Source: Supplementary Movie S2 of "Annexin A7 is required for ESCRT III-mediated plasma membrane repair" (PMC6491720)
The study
The authors injure the plasma membrane of cultured human cancer cells, mainly by laser, and study what the calcium- and phospholipid-binding protein ANXA7 does. They also add purified proteins to artificial membranes.

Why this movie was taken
It is a cell-free test. Secondary lipid bilayer patches with free edges rest on a continuous primary bilayer on mica; the free edges model the edge of an injured plasma membrane. The lipids are POPC and POPS (9:1), with the membrane dye DiD. Recombinant ANXA7 (GFP-tagged in the related figure) is added in buffer with calcium at 22 °C. The movie is a single grey panel of time-lapse epifluorescence; it appears to be the DiD channel, but no label says so. Imaging was at 3-10 frames per second. The printed clock runs from 00:00 to 14:55, apparently min:s. The moment of protein addition is not marked. The bar in the frames reads 20 µm, although the supplement's legend says 50 µm.

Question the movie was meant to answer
Does adding ANXA7 affect a membrane patch with free edges, and if so how, where and when?

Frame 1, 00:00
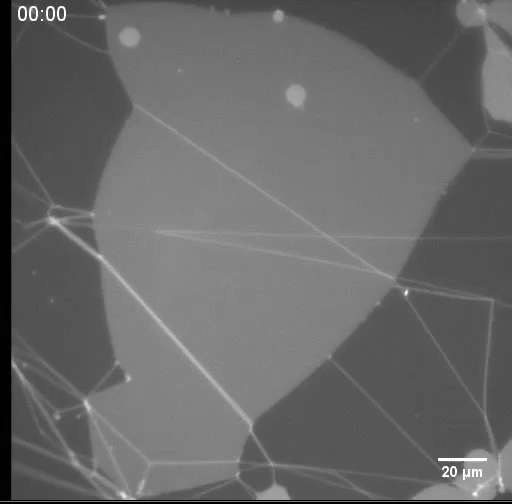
The system is a flat sheet of POPC and POPS lying on a second, continuous bilayer supported on mica, with a thin water layer probably between them. The upper patch ends in free edges, where lipids must curve round to hide their hydrophobic tails; that costs energy, so line tension pulls the edge short and smooth, while adhesion to the membrane below keeps the patch spread. This imitates the rim of a plasma membrane wound, without cytoskeleton or other proteins. POPS supplies the negative charge through which calcium lets ANXA7 bind. The experiment asks whether that binding alone can reshape the membrane, and whether it starts at the edge or in the interior. In other work with such patches, different annexins caused rolling, folding or blebbing.

Here the large patch is flat and intact: its DiD signal, presumably, is even and higher than that of the surrounding primary bilayer, as expected for two stacked membranes. Its edges run as smooth arcs between corners where thin threads attach, probably lipid tubules or strands that pin the rim. Small brighter discs are probably vesicles or extra bilayer layers. The rim shows no thick, bright band that would suggest rolled membrane. Nothing here shows whether ANXA7 has arrived, so this serves as the starting state.

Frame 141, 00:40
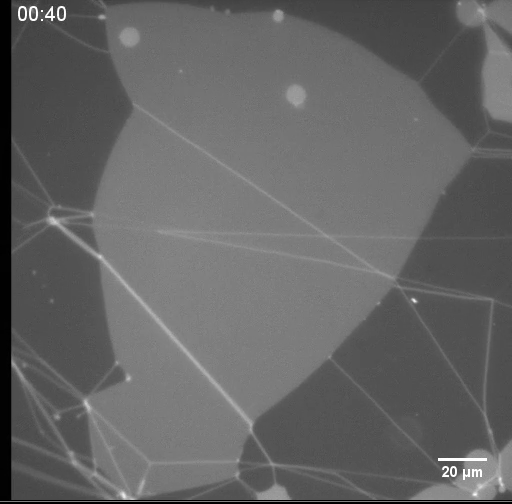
The patch is holding its mechanical balance: over these 40 s its free edges keep the same arcs and stay pinned at the same corners, with no thickened rim, retraction or new hole. Adhesion and pinning therefore still match line tension. Either ANXA7 has not arrived, or too little has bound to bend the membrane; the DiD signal cannot tell these apart.

The buffer above is moving, at first in a pulse. Blurred bodies, probably lipid vesicles floating above the focal plane, flash past at about 00:12. Another enters near the left edge at 00:15 at roughly 27 µm/s, slows to about 5 µm/s by 00:24, then drifts on across the edge and over the primary bilayer without catching on the rim. Such a decaying flow is what adding protein solution would produce, although sinking into slower fluid near the surface could also slow the vesicle, and nothing marks the addition. In the same seconds a bright particle just outside the edge, probably a lipid aggregate or small vesicle, shifts most of its 4-5 µm and then slows, while the patch corner beside it stays put.

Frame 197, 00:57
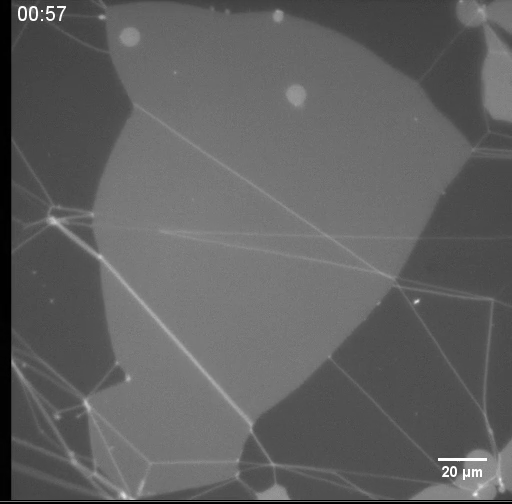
The patch remains in the same balance of adhesion, pinning and line tension: over these 17 s its free edges keep their arcs and corners, and the small notch in the rim neither widens nor closes. There is no sign of folding, rolling or a new hole, so nothing here shows an effect of ANXA7. The protein may be absent or still too sparse to bend the membrane.

The only movement is in small objects. The blurred body, probably a vesicle suspended in the buffer, disappears within about 5 s, which fits its earlier drift. A tiny speck within the patch creeps roughly 2.5 µm, mostly early on, while the bright particle outside the edge shifts about 1.5 µm in nearly the opposite direction. Other specks and both bright discs stay put. Such unequal motions suggest loosely tethered or diffusing lipid particles rather than the patch itself being pulled.

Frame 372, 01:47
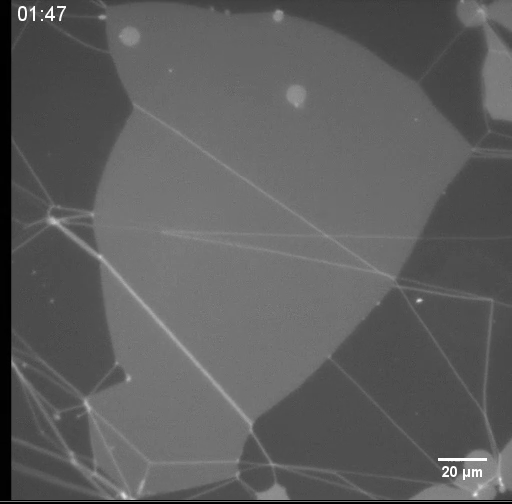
The patch still holds its balance over these 50 s: its free edges keep the same arcs, corners and notch, with no bright rim, retraction or new hole. If ANXA7 has reached the membrane, too little has bound, or too little time has passed, for it to bend or detach the edge.

The buffer above keeps flowing. A second faint ring, probably another vesicle blurred because it floats above the focal plane, appears over the upper part of the patch by 01:13. It drifts steadily toward and across the long straight edge at roughly 4 µm/s, close to the pace the first vesicle had slowed to, without catching on the rim. A slow current therefore persists after the early pulse; whether it is left over from an addition or is convection remains open.

The membrane does not follow that current. The tiny speck in the patch creeps about 2 µm against the vesicle's direction, and the particle outside shifts about 1 µm, which fits diffusing or tethered lipid near the surface.

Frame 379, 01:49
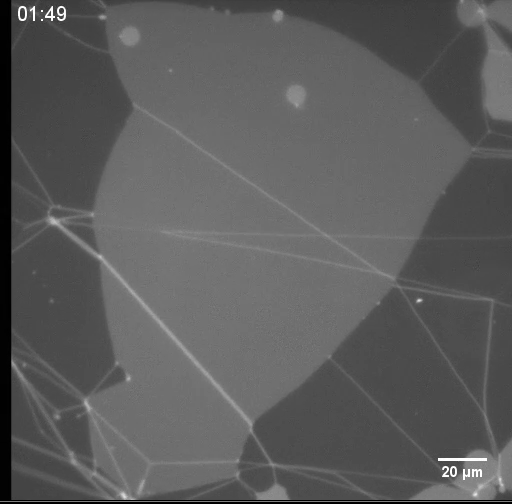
The patch did not visibly change in these 2 s: its free edges keep the same arcs, corners and notch, and the strands attached along the rim stay where they were, so adhesion and pinning still balance line tension. The left edge, where several strands meet it, shows no thickened DiD band, retraction or new hole, so no rolling or folding has begun there. The small lipid particles on the primary bilayer also hold their places.

Any slight softening of the strands and discs is no more than a small focus change would give, and should not be read as lipid loss or membrane bending. So short an interval says little about slow ANXA7 binding, which DiD would not report directly; it rules out only a fast, large-scale response of the membrane at this moment.

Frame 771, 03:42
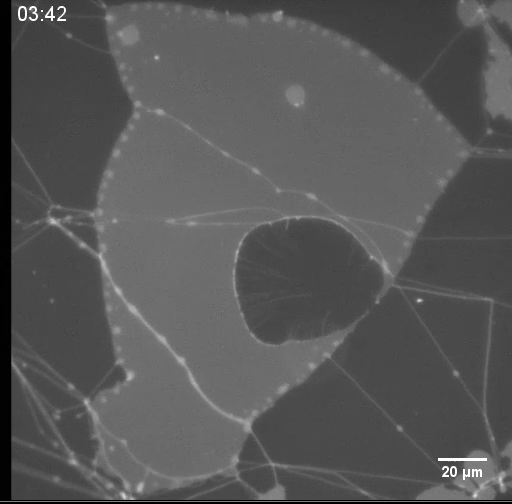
The membrane has left its balance, and the cause is probably ANXA7 binding with calcium, though DiD does not show the protein. The lipid strands respond first: beads appear by about 02:08-02:27, and by 03:04 some begin to slacken. The free edges then roughen, and by 03:25 carry a row of bright, fairly regular spots. In near-identical patches ANXA7 forms fluid lenses, probably lipid and protein held between the two leaflets, mostly near edges (PMC6037701); these spots are probably such lenses, though small blebs would look alike. Strands and neighbouring patches change too, which suggests an agent arriving from the buffer.

The first hole starts at the free edge. At about 03:05-03:07 a small bay beside a bright spot on the rim, just below the pinned corner, balloons inward through a narrow mouth. The hole is about 40 µm wide by 03:25 and 60 µm by 03:42, its inward rim slowing from about 3 to 1 µm/s, while the DiD signal of the primary bilayer persists beneath. Its bright rim and the radial threads behind it recall the rolling with small perpendicular rolls seen with ANXA7 and ANXA11 in that work. Yet the rim's extra DiD equals only about 0.5 µm of flat patch after more than 40 µm of retreat, so most of the lipid has gone elsewhere, unless the dye in a tight roll is quenched. The outer edge barely retreats, perhaps because it is pinned.

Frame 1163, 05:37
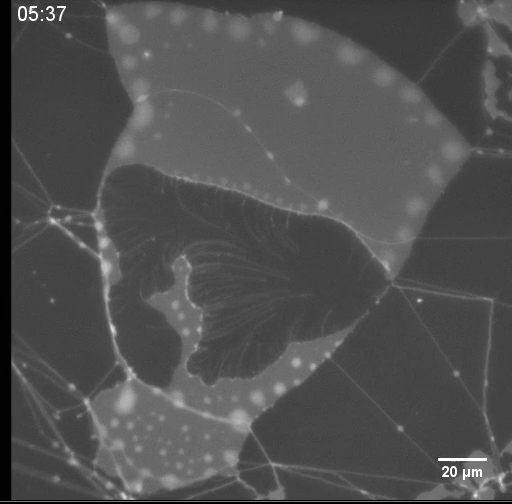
The patch now changes in two ways: part of it retreats while the rest fills with bright round bodies, probably lenses. The hole widens from about 60 to nearly 120 µm, but its rim becomes uneven. A lobe advances at roughly 1.2-1.6 µm/s to the left edge by about 04:26-04:40, while the neighbouring rim scallops and nearly stalls. Local pinning probably resists retreat, and the fanned threads are lipid left behind, either pulled out at adhesion sites or as thin rolls. From about 04:49 a second, smooth lobe with few threads buds from the rim and runs down beside the left edge to the thick strand, isolating a tongue of membrane. The rim stays thin despite tens of micrometres of retreat, and rim and threads together hold only a few per cent of the DiD expected from the lost membrane, so a growing roll is unlikely to be its main store.

Along the outer edges the lenses become larger and fewer, suggesting that they merge like droplets; their soft outlines fit thickness that tapers toward the margin. By 03:52 a few small ones also appear inside the lower patch, and more from 04:01, so lens formation is not confined to free edges. ANXA7 gathering with POPS is the likely driver, but DiD cannot show it.

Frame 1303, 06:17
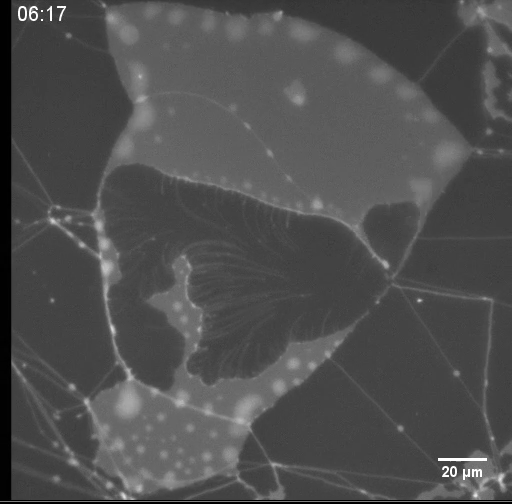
The patch fails a second time after the first hole has stopped spreading, and the failure begins where membrane was pinned. For about 33 s the first rim and the isolated tongue hold still. Between 06:14 and 06:16 a tiny gap opens at the corner where the first hole's rim meets the outer edge; by 06:17 a hole about 20 by 26 µm fills the wedge above it. The far rim therefore moves at more than 10 µm/s in this first second or two, much faster than the first hole. The corner attachment probably gave way, letting line tension and weakened adhesion pull the sheet back at once. The first hole's rim and the outer edge both survive as thin bands meeting at that corner. Two lenses that lay in the wedge are gone from their places, and a single bright body now sits against the retreating rim, so they were probably swept along and joined. The DiD signal of the primary bilayer remains beneath.

Elsewhere neighbouring lenses at the left, right and lower edges join into larger ones, directly supporting the merging suggested earlier.

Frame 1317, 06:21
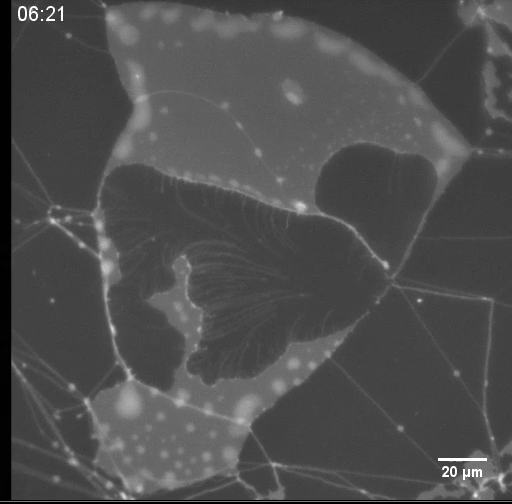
The second hole spreads quickly, and the membrane it displaces crowds into the remaining upper patch. Its width roughly doubles, from about 20 to 50 µm; its inward rim retreats about 7 µm/s at first, then about 5 µm/s, already slower than in its first moment. This still outpaces the first hole's 1 µm/s, probably because less holds it back: the rim is smooth and leaves only one or two faint threads, one trailing from a small notch.

Far from the rim, the beaded strand and nearby edge lenses shift away from the hole by several micrometres, and edge lenses flatten, stretch along the rim and merge, as fluid inclusions would. Many tiny spots, probably new lenses, appear ahead of the retreating rim. Lipid is therefore pushed outward, and part of it is probably taken up into these bodies: line tension and weakened adhesion drive the rim, and the membrane ahead is compressed.

The outer edge and the boundary with the first hole persist as thin strands, and the lower patch barely changes.

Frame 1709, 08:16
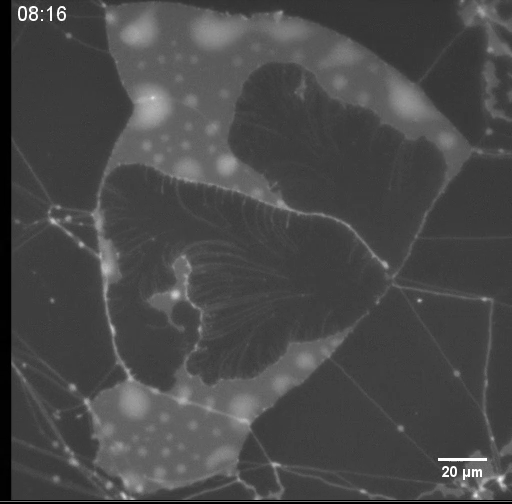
The second hole finishes its burst and stops, and the remaining membrane then relaxes by gathering its bright inclusions into fewer, larger lenses. By 06:40 its inward rim has retreated another 30-35 µm or so; it then barely moves for over 90 s. The rim, smooth at first, is now scalloped and trails radial threads, so it probably met pinning sites like those that stalled the first hole. A small membrane island is left where the bright disc lay, suggesting local attachment there; it slowly shrinks.

Small lenses crowd the surviving upper patch by 06:40. The upper patch has then lost about 40% of its area but only about a fifth of its DiD relative to the lower patch, so roughly half of the displaced dye stays in the surviving membrane and the rest is lost or hidden from view. The lenses then coarsen: two beside the rim fuse between 06:59 and 07:37, and edge lenses grow to about 20 µm. Merging probably lowers the energy of their margins, as when droplets coalesce.

The isolated tongue also opens inside from about 07:18, leaving its edge as a thread while lipid collects in one bright body. ANXA7 presumably sustains this, but DiD cannot show it.

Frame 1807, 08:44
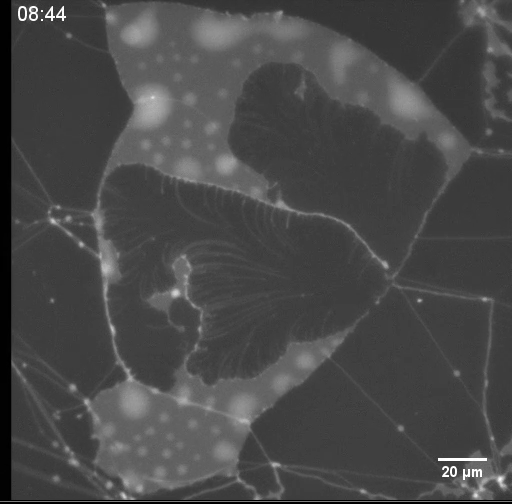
The patch is now in slow relaxation: both large holes have essentially stopped, and the remaining membrane lowers its energy by reshaping and merging lenses. Near the upper right edge, a lens stretched along the rim rounds up by about 08:30, stays separate from its smaller neighbour until 08:38, then joins it into one elongated body by 08:44. A stretched lens in the lower patch also becomes round. Rounding over seconds suggests that these are fluid, with line tension at their margins pulling them toward a circular footprint; the wait before joining suggests that the narrow strip of flat membrane between neighbours must first give way.

Free edges still retreat where little membrane holds them. The narrow wedge between the two holes pulls back a few micrometres, opening a notch and leaving threads, and the tail of the isolated tongue thins to a thread. On its far side the second hole's rim keeps a small notch that points into the band below the large lens there. The otherwise stationary rims support pinning. Whether ANXA7 is still binding cannot be read from DiD.

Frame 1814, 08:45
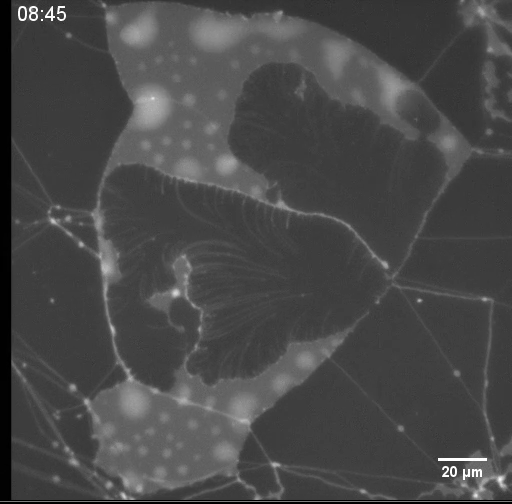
The patch ruptures a third time, so the slow relaxation was only a pause and the membrane was still under stress. Within about a second, a hole roughly 15 by 20 µm opens in the narrow band between the second hole and the outer edge, on the flank of the large lens there. It meets the second hole through a small gap exactly at the notch that was already in that rim, so the tear most likely started at this notch and widened once inside the band, as the first hole did at its own free edge; a start inside the lens margin is less likely but not excluded. The rim moved at several µm/s or more, at least as fast as the second hole's burst.

The lens is not simply lost: part of it is pushed back as a bright crescent, hazy DiD remains where its flank lay, and swellings appear beyond it, again suggesting displaced lipid crowding ahead of the rim. The outer edge survives as a thin, pinned band, and the lower patch is unchanged.

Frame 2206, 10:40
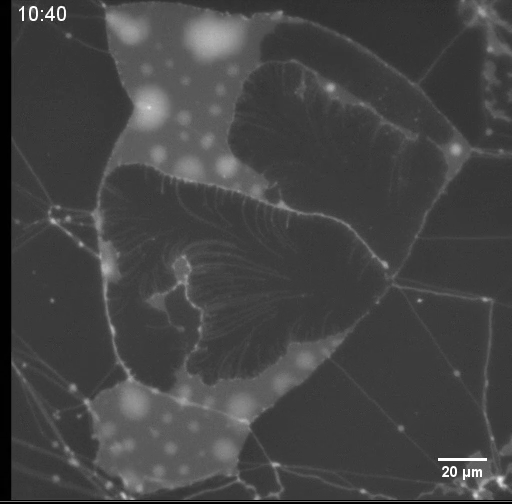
The third rupture consumes almost the whole band between the second hole and the outer edge. By 09:04 its rim has retreated nearly 60 µm toward the main upper patch, at about 6 µm/s in the first five seconds and more slowly after; it then creeps only about 5 µm further by 10:40. The outer edge and the second hole's boundary survive as thin strands, with a narrow sliver and corner remnant each holding a compact lens.

A haze of DiD stays over the primary bilayer where the large lens had been and fades over about 30 s. The lens has probably spilled part of its contents, which then spread or drifted away; ANXA7 lenses also rupture and lose material when edges retract in other work (PMC6037701). The rest moves ahead of the rim: the nearest lens becomes elongated, then lumpy, and rounds over the next minute to about 25 µm. Smaller lenses in the upper and lower patches become fewer and larger, by merging or perhaps by exchanging lipid. The tongue's bright body fades between about 09:00 and 09:14, ending as a thread, so its contents drained or escaped. The older rims barely move, again suggesting pinning.

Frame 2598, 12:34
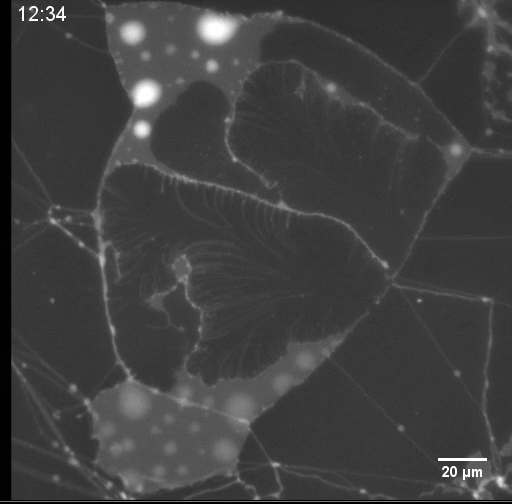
The upper patch ruptures a fourth time after nearly a minute of slow coarsening, so pinned rims again only delayed failure. At about 11:45 the notch at the tip of the wedge between the first two holes breaks inward; within two seconds the tear runs through the row of lenses there, leaving the old rims as strands. It is about 25 µm across its upper part by 11:55, creeps to about 29 µm by 12:22 and nearly stops. Its rim stays smooth, without radial threads, suggesting little pinning. A DiD haze is left where the lenses lay and fades within tens of seconds, so some probably spilled their contents.

The surviving lenses reshape. The large one beside the hole is pulled into a teardrop, then rounds up; even the largest one near the top edge narrows from about 17 to 12 µm and brightens, its total DiD at first changing little. The same material has therefore probably become thicker and more compact, as a lens would if tension in the surrounding membrane fell. The upper patch as a whole loses about as much DiD as area, roughly a quarter, so no net storage of displaced lipid is visible this time. Lower-patch lenses stay broad and dim, arguing against a focus change. Separately, the left-edge remnant opens into threads by 11:36. ANXA7's continuing role remains inferred.

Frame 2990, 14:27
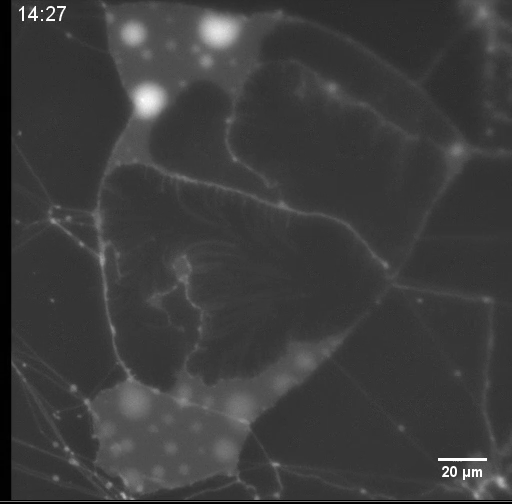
The patch has returned to slow relaxation: no fifth rupture occurs, the rims of all four holes move by about 1 µm at most, and the surviving membrane mainly merges its lenses. In the narrow neck beside the fourth hole, the smaller lens edges toward its larger neighbour by 12:53, the two form a single teardrop by 13:12, and this is round by 13:31, then stays put. The product is about 13 µm across, against roughly 11 and 7 µm before, so the contents were pooled rather than lost, and the merged body rounds up as a fluid would, as in earlier mergers.

The lower patch keeps its broad, dim lenses almost unchanged, probably because no rupture has occurred next to it recently. Late softening of strands and rims is focus drift, not lipid loss. Earlier pauses also ended in rupture, so stillness does not prove equilibrium, nor that ANXA7 has stopped acting.

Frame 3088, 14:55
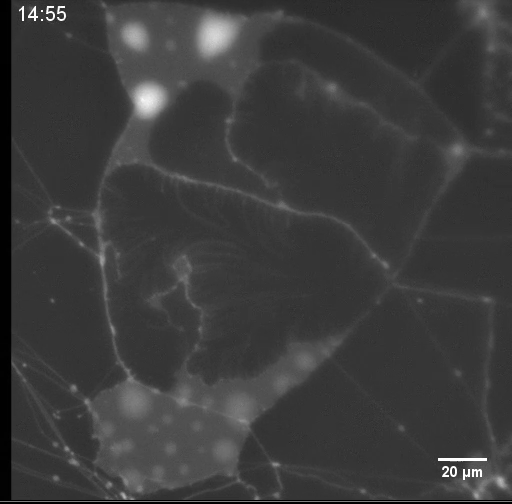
The upper patch ends the movie still coarsening: its lenses merge while the membrane between them stays intact, with no fifth rupture and no measurable rim movement. Until about 14:41 little changes. By 14:46 the roughly 6 µm lens beneath the largest one stretches toward it, apparently taking in tiny neighbours, and by 14:51 the two form a broad teardrop. The lens to its left absorbs a small neighbour in the same few seconds. Both products are still lopsided at 14:55, so rounding is unfinished. As before, a long wait and a quick join suggest that breaking the thin strip of flat membrane between lenses is the slow step. The neck lens and lower patch hold still.

Over the whole movie, the patch answers at its strands and free edges first, then fills with lens-like bodies and tears in bursts that begin at notches or pinned points of its free edges; no large roll gathers at the rims. That fits ANXA7 altering curvature and adhesion and collecting lipid into lenses, but DiD shows no protein, and no protein-free control appears here.

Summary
A POPC/POPS patch lies on a continuous supported bilayer. Adhesion and pinned corners keep it spread while line tension pulls on its free edges. A pulse of buffer flow passes at about 00:12-00:24, possibly the protein addition, yet until at least 01:49 the patch stays flat, with smooth rims. From about 02:08 to 03:25 the lipid strands bead and slacken and the free edges gain rows of bright round bodies, probably because ANXA7 binds POPS through calcium. These are probably the fluid lenses that ANXA7 forms in near-identical patches (PMC6037701), though blebs would look similar. A hole starts at the free edge at about 03:05, spreads at about 1 µm/s and leaves fanned threads, while lenses also arise inside the patch from about 03:52. Three more ruptures follow, at about 06:15, 08:45 and 11:45, at a pinned corner or at notches in existing rims. The second hole's rim reaches more than 10 µm/s, then slows and stalls, probably on pinning sites. During the pauses lenses merge; ruptures push them aside or spill them as a fading haze. By 14:55 more than half of the patch area has gone, leaving two main lens-filled regions joined by thin strands along former edges, while the primary bilayer still shows DiD signal beneath.

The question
The movie answers this partly. The patch clearly changes: strands and free edges respond first, then lens-like bodies appear inside, and the area shrinks in bursts. It is unchanged at 00:00 and 01:49; edge and interior lenses with two holes are plain at 06:21, a third rupture at 08:45, and the final state at 14:55. Onset lies between 01:49 and about 02:27. ANXA7 is the likely cause, since strands and neighbouring patches change in the same period, and since comparable patches already in calcium did not roll without annexin in other work (PMC6037701). But addition is unmarked, DiD does not show protein, and no control appears here, so neither delay nor causation can be established from this movie alone. ANXA7 also causes rolling in that work; here rims stay thin and hold little lipid, so rolling, if present, is slight or its dye is quenched.

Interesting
1. Ruptures begin at weak points of free edges: a bay beside a bright rim spot, a pinned corner, then notches left in older rims, while the original edges survive as strands. Bound ANXA7 or pinning may stabilise edges and concentrate stress where they are broken. Sure for the first and fourth, fairly sure for the second and third; unsure of the cause. Image ANXA7-GFP with DiD at high speed at these points.

2. The first hole leaves dense, curved threads, whereas the fourth leaves a smooth rim. Threads may record adhesion sites between the bilayers, perhaps ANXA7 bridges, or thin rolls. The difference is clear; the cause is a guess. Test by varying ANXA7 dose and calcium, chelating calcium afterwards, and measuring bilayer spacing and thread height.

3. After the fourth rupture, lenses in the upper patch become compact and bright without at first gaining much DiD, while lower-patch lenses stay broad and dim. A fall in membrane tension may let flat lenses round up, so their shape could report tension. Sure that they differ, less sure of the cause. Measure height by interference or atomic force microscopy and cut holes by laser with and without ANXA7.

